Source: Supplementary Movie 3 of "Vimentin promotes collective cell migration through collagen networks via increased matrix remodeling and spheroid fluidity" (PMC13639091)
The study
The authors embed spheroids of mouse embryonic fibroblasts, wild-type (Vim+/+) or lacking the intermediate filament protein vimentin (Vim-/-), in collagen I gels and test what vimentin does in their spreading and in their mechanical effect on the gel.

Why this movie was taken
It is part of the measurement of forces spheroids exert on collagen. One Vim+/+ spheroid sits in a 1.5 mg/ml collagen gel containing 2 µm fluorescent beads, which mark the position of the gel. Single panel, 10× widefield. The movie is described as a bead displacement map; in this method displacements are computed from the bead images by particle image velocimetry, so the cyan arrows should be those displacements. The red outline is not explained in the text. It is not said whether arrows are cumulative or between frames. The movie covers 24 h in 9 frames; the methods give imaging every 15 min, starting about 3 h after gel preparation, but no clock is printed and the frame interval is not stated. Scale bar 100 µm.

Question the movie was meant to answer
Does the collagen around the spheroid move over time, and if so in what direction, how far and where?

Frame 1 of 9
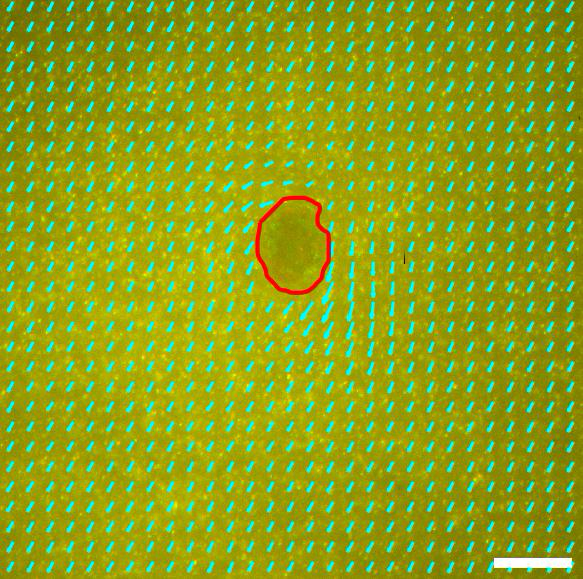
The system is a compact ball of wild-type fibroblasts, roughly 90 by 120 µm, embedded in a collagen I network that it can deform. In fibroblasts generally, actomyosin tension reaches the fibres through integrin adhesions and draws matrix inward, while protruding cells or an expanding cell mass can push it outward. Vimentin, present here, forms a network that mechanically supports the cytoplasm and interacts with actin. The beads report where the gel goes, so the experiment asks whether these cells pull, push or do both as they spread.

At this point the spheroid is still compact: its presumed boundary, the outline, is smooth apart from one notch, and no invading strands are resolved. The gel is already disturbed locally. Nearly identical arrows far away indicate a shared shift, probably stage or whole-gel drift, rather than cell force. Against that background, arrows shorten and turn beyond the pole near the notch, and lengthen beside and beyond the opposite end on the notched flank. If the thicker ends are arrowheads, subtracting the drift leaves collagen displaced mainly away from the spheroid in both places, which favours pushing; reversed arrows would mean pulling. The disturbance is uneven and fades within about 100–150 µm, suggesting local rather than uniform loading.

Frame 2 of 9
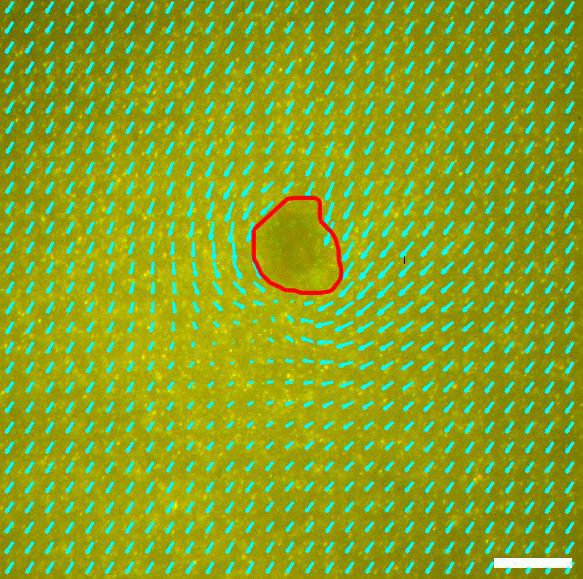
The spheroid now appears to haul collagen inward from all sides. With thick ends as arrowheads and the distant shared shift subtracted, the gel on both flanks moves toward the cells. Below the widening end, arrows shrink almost to nothing or turn, leaving residual motion back toward the spheroid, and above it the inward component is weaker. The disturbance reaches roughly 150–200 µm, farther than before. Its sign has reversed relative to frame 1 whichever end is the head, so frame 1's local outward push, if real, did not persist.

Meanwhile the outlined mass broadens from about 90 to 115 µm, mostly on the notched flank near the lower end, with little change in length. Cell-mass expansion alone would push collagen outward, so the likelier explanation is that peripheral fibroblasts are spreading, gripping fibres through integrins and pulling with actomyosin. Fibrous collagen can carry such tension far. Individual protrusions are not resolved, and this movie alone cannot isolate vimentin's contribution.

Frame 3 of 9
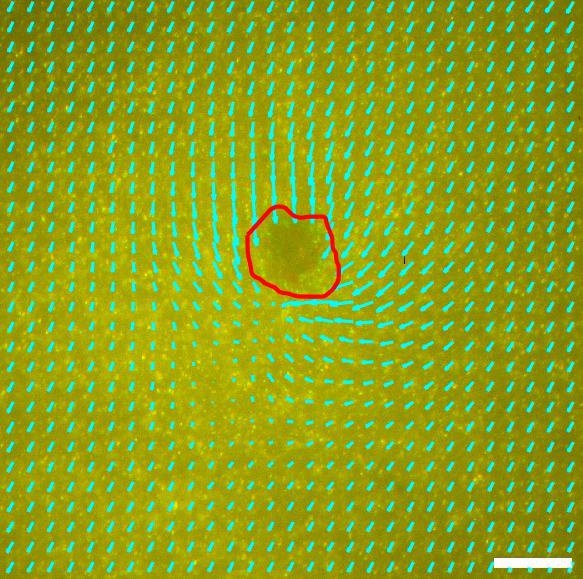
The fibroblasts have strengthened their inward pull, most sharply beyond the notched end, where it was weak before. Collagen there now carries long arrows aimed at the spheroid, and beneath the opposite end arrows that had nearly vanished now point back toward it, or run alongside its edge. The reach is still roughly 150–200 µm, so deformation has mainly intensified within an existing zone.

The notched end has drawn back by about 10–25 µm while width barely changed, leaving a rounder mass about 118 µm across. Retreat alongside inward-moving gel fits actomyosin contraction by attached cells, probably transmitted between neighbours, rather than expansion; a redrawn outline could account for part of it. The unevenness suggests that adhesion, contractility or local fibre structure differs around the rim.

Distant bright beads hold position between these frames although their arrows persist, favouring displacements measured from a fixed reference. If so, longer arrows mean accumulated deformation, not necessarily faster pulling.

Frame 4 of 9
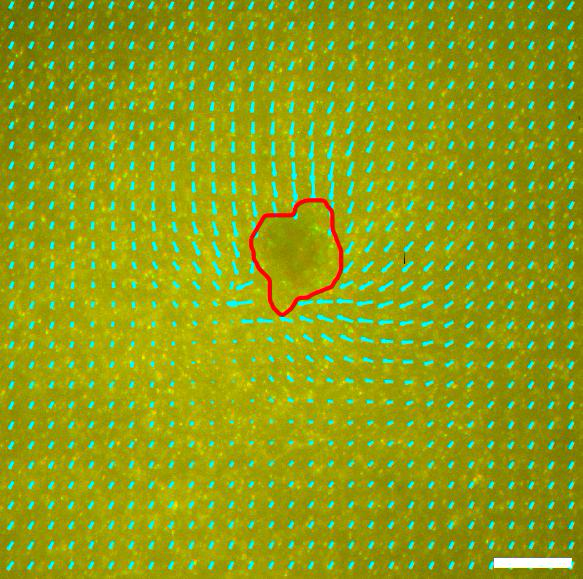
The fibroblasts keep what they have pulled in, but further hauling slows sharply while the boundary starts to reshape. Beads within about 80 µm of the rim move only about 0.3 µm closer this interval, against about 1.6 µm in the one before, and most of that lies ahead of the notched end and beneath the notched flank, about 1 µm each. No general outward movement accompanies the shorter arrows, so the gel is not relaxing as a whole. Distant arrows shorten in a similar proportion while distant beads stay put, so a change of arrow scale is the likelier cause.

The outline gains a pointed extension about 25 µm long at the previously smooth end and a blunt lobe reaching about 20 µm farther at the notched end. These may be peripheral cells or small groups entering the collagen, but the tip has no clear cellular contrast and rests on the outline; about half of the lobe refills space the mass occupied earlier. Inward movement peaks ahead of this lobe and is weak beside it, as expected if its cells hold the gripping adhesions.

A few arrows beside the pointed tip aim away from the spheroid, yet beads there do not move out, so mistracking at a changing edge is more likely than pushing.

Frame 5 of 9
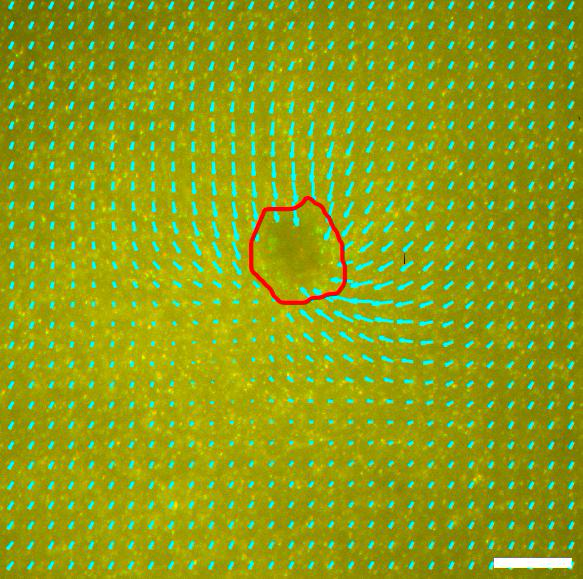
The fibroblasts hold most of the collagen deformation while their grip shifts from the two ends to the flanks, and the spheroid becomes compact again. The pointed extension at the smooth end has gone, the edge there lying about 15 µm farther back, and the blunt lobe at the notched end has narrowed to a small peak. Either peripheral cells extended and then retracted, as fibroblasts often do before committing to invasion, or the outline was traced differently; with no resolved cells, frame 4's suggestion of invasion is weakened.

The gel's own movement gives the retraction some support. Beads ahead of both ends slip outward by about 0.4 µm, while those on both flanks move in by about 0.5–0.8 µm. This is what a small elastic recoil would look like where cells let go of fibres and neighbours took up load, though the shifts are only a few times the tracking noise.

Elsewhere the field is nearly the same in length and reach, and distant beads hold still. Arrows that persist while beads hardly move must show displacement accumulated from a fixed reference. The inward deformation is therefore being held, either by sustained contraction against the gel's elastic resistance or by permanent fibre rearrangement, which cell traction can cause in collagen (PMC5635002); these maps cannot separate the two.

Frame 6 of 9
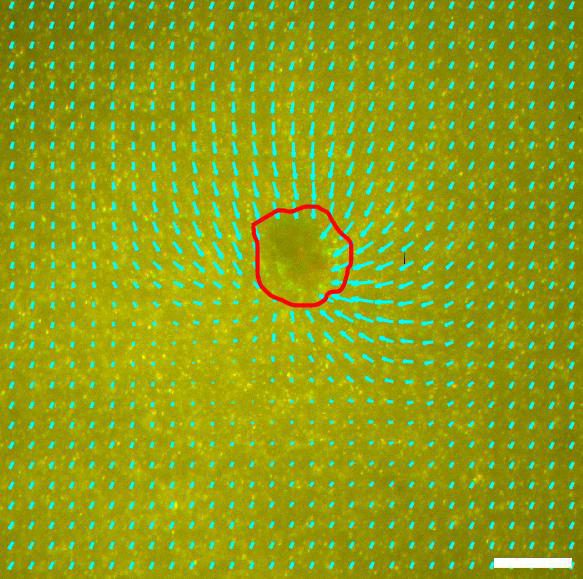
The fibroblasts still hold the collagen drawn in, with slow further pulling mainly on the notched flank. Beads beside that flank move about 0.8 µm closer and those ahead of the notched end about 0.4 µm, while beads beneath the smooth end move about 0.4 µm away. Short arrows just beyond the smooth end now aim at the spheroid, but the shared shift opposing them has also shrunk and turned slightly. They therefore show inward displacement gathered earlier becoming easier to see, rather than new traction at that end.

The small peak at the notched end has gone, the edge lying about 10 µm farther back, and arrows ahead of it shorten a little. Collagen there has not slipped outward, so the cells have probably kept their grip while the edge rounded up; loss of the peak alone does not show release. The outline remains compact, with a new corner and a modest bulge, but the dark core does not follow these contour shifts, so retracing could explain them.

Overall reach is similar, and the average gain near the rim is only about 0.3 µm. Contraction and gel resistance are close to balance, with local shifts of load around the rim, and sustained invasion is still not evident.

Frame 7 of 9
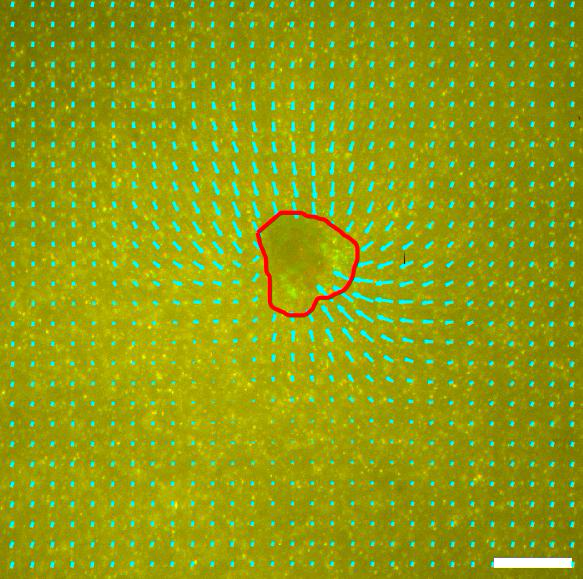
The fibroblasts keep drawing collagen in, slowly, and the smooth end now takes part. Beads beneath that end move about 0.6 µm closer, and those below the notched flank and beside the opposite shoulder about 1 µm, for an average of about 0.4 µm near the rim. Arrows shorten beyond the notched end and lengthen slightly beyond the smooth end, but the shared distant arrows have also shrunk, so arrow length alone misleads here. With less drift the convergence is plainer, still within about 150–200 µm. This slow creep is far below the early hauling of more than 1.5 µm per interval; it could be contraction working against a stressed gel, or fibres gradually rearranging under sustained load.

The outline extends a blunt lobe about 13 µm farther at the smooth end, while the notched end recedes by about 8 µm. Gel ahead of the lobe moves toward it, so if peripheral cells are advancing there, they are probably pulling on fibres rather than pushing them aside. Bright, bead-like texture fills the lobe and the notched flank, outside the dark core, perhaps gel drawn against or overlapping the rim. Without resolved cells, invasion remains unproven.

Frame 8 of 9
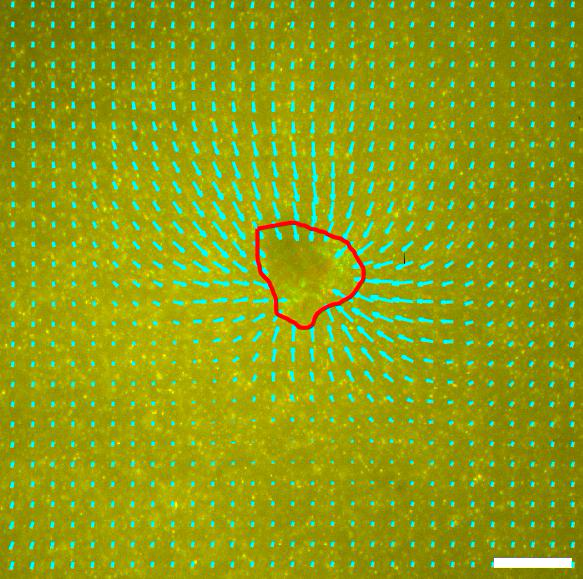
The fibroblasts go on drawing collagen in slowly, now from nearly every side. Beads within about 80 µm of the rim move about 0.35 µm closer, the same creep as in the interval before, with the clearest movement beneath the smooth end and on the side opposite the notched flank. Arrows lengthen much more than this, by roughly half or more around most of the rim, without a matching jump of the beads. Much of that increase is therefore probably a change of arrow scale; the distant arrows are now too short to rule it out. The firmer conclusion is that loading has become more even: the flank that showed least displacement now carries inward arrows, and its beads moved in too.

The notched end recedes by about 13 µm while the smooth end's lobe narrows and advances about 16 µm. The dark core shifts the same way by about 6 µm while distant beads stay put, and the space given up at the notched end loses some of its dark contrast, so the mass itself has probably moved and retracing alone is less likely. Collagen ahead of the lobe still moves toward it, so cells there are probably hauling the mass along fibres rather than pushing. Individual invading cells remain unresolved.

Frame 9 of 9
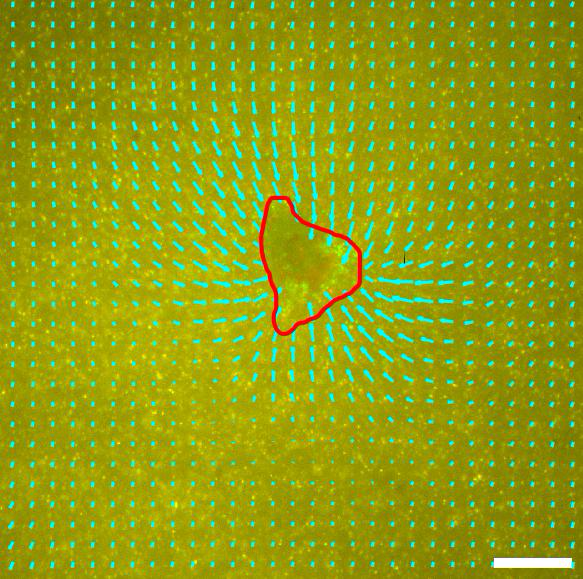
The fibroblasts are now extending from the mass again while keeping their grip on the gel. At the notched end, the edge that receded last frame advances about 33 µm as a blunt lobe. Smooth, bead-poor material continuous with the dark core fills much of it, and the area darkens as the lobe forms, so a group of peripheral cells has probably moved in. This is mainly re-extension: about 85% of the lobe lies where the outline has been before, and its tip is only about level with the edge in frame 1. At the opposite end the lobe's tip lies about 25–30 µm to one side, suggesting that one set of cells retracted as neighbours extended, or that the outline was retraced.

Collagen ahead of the new lobe still points toward it, and beads there move slightly inward, so these cells probably advance by pulling on fibres rather than pushing them aside. Elsewhere the gel creeps in by about 0.2 µm, so the deformation is essentially held.

Over the movie, beads within about 80 µm of the rim move roughly 5 µm toward the spheroid, about two-thirds of it in the first two intervals. The movement fades over about 150–200 µm. Whether the lobe becomes lasting invasion is untested here.

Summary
Wild-type fibroblasts in a spheroid probably grip collagen fibres through adhesions and pull with actomyosin, and the fibrous gel carries this tension well beyond the cells. Times assume nine even frames over 24 h, about 3 h apart. At the start (frame 1) the mass is compact, and arrows suggest slight outward displacement. Most hauling comes next: beads within about 80 µm of the rim move inward by about 1.8 µm by 3 h (frame 2) and another 1.6 µm by 6 h (frame 3), most at the two ends. From 6 to 24 h (frames 4–9) the deformation is held and creeps on at only 0.2–0.4 µm per interval, with small local slips and shifts of load, while the outline extends and retracts lobes. The longer arrows at 21 h (frame 8) are not matched by faster bead movement. At 24 h (frame 9) a blunt lobe, probably a cell group, re-extends at the notched end, mostly into space the mass held before. Individual cells are unresolved.

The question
Largely answered. The collagen moves, and after the start its direction is toward the spheroid, first unevenly, later from nearly all sides. Summed over the movie, beads within about 80 µm of the rim move roughly 5 µm inward, those at 80–140 µm about 3 µm, and the field fades over about 150–200 µm. About two-thirds of the near-rim movement is done by frame 3. These distances come from the beads and are approximate; the arrows have no scale, are magnified, and probably change scale between frames. Arrows that persist while beads hardly move favour accumulated displacement from a fixed reference. Inward displacement that grows over time was also found around tumour spheroids in collagen (PMC7192581). Displacement alone does not give force.

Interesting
First, the pull is front-loaded. In the companion Vim-/- movie the gel moves in by only about 0.2–0.4 µm per interval from the beginning, about 2 µm by its eighth frame, without the early burst. Vimentin may help cells load the gel quickly, but spheroid size, timing and local gel could differ. Confidence is good for the two movies, low for the cause: one spheroid each. Track beads every 15 min in many spheroids, with vimentin re-expressed.

Second, arrows reverse from outward to inward between frames 1 and 2. The inward half is confirmed by beads; the outward half rests on arrows in one frame with nothing earlier to compare. Swelling, early protrusion or gel settling could push before adhesions mature. Surface tension may also matter: glioblastoma spheroids drew collagen in before cells migrated, even while expanding (PMC11069407). Confidence is low. Image from embedding onward, with and without blebbistatin, and include cell-free gels.

Third, the outline grows about 40 µm toward the notched flank and 50 µm at the smooth end, while the other two sides end near where they began. Bead-like texture gathers inside the outline on those growing sides, on the flank from about frame 2 and at the smooth end most clearly in frames 7–9. Cells could be compacting gel against the rim or engulfing beads, or the outline may enclose gel; widefield overlap is possible. The texture is fairly clear, its cause is not. Confocal imaging of beads, collagen and membrane would separate these.

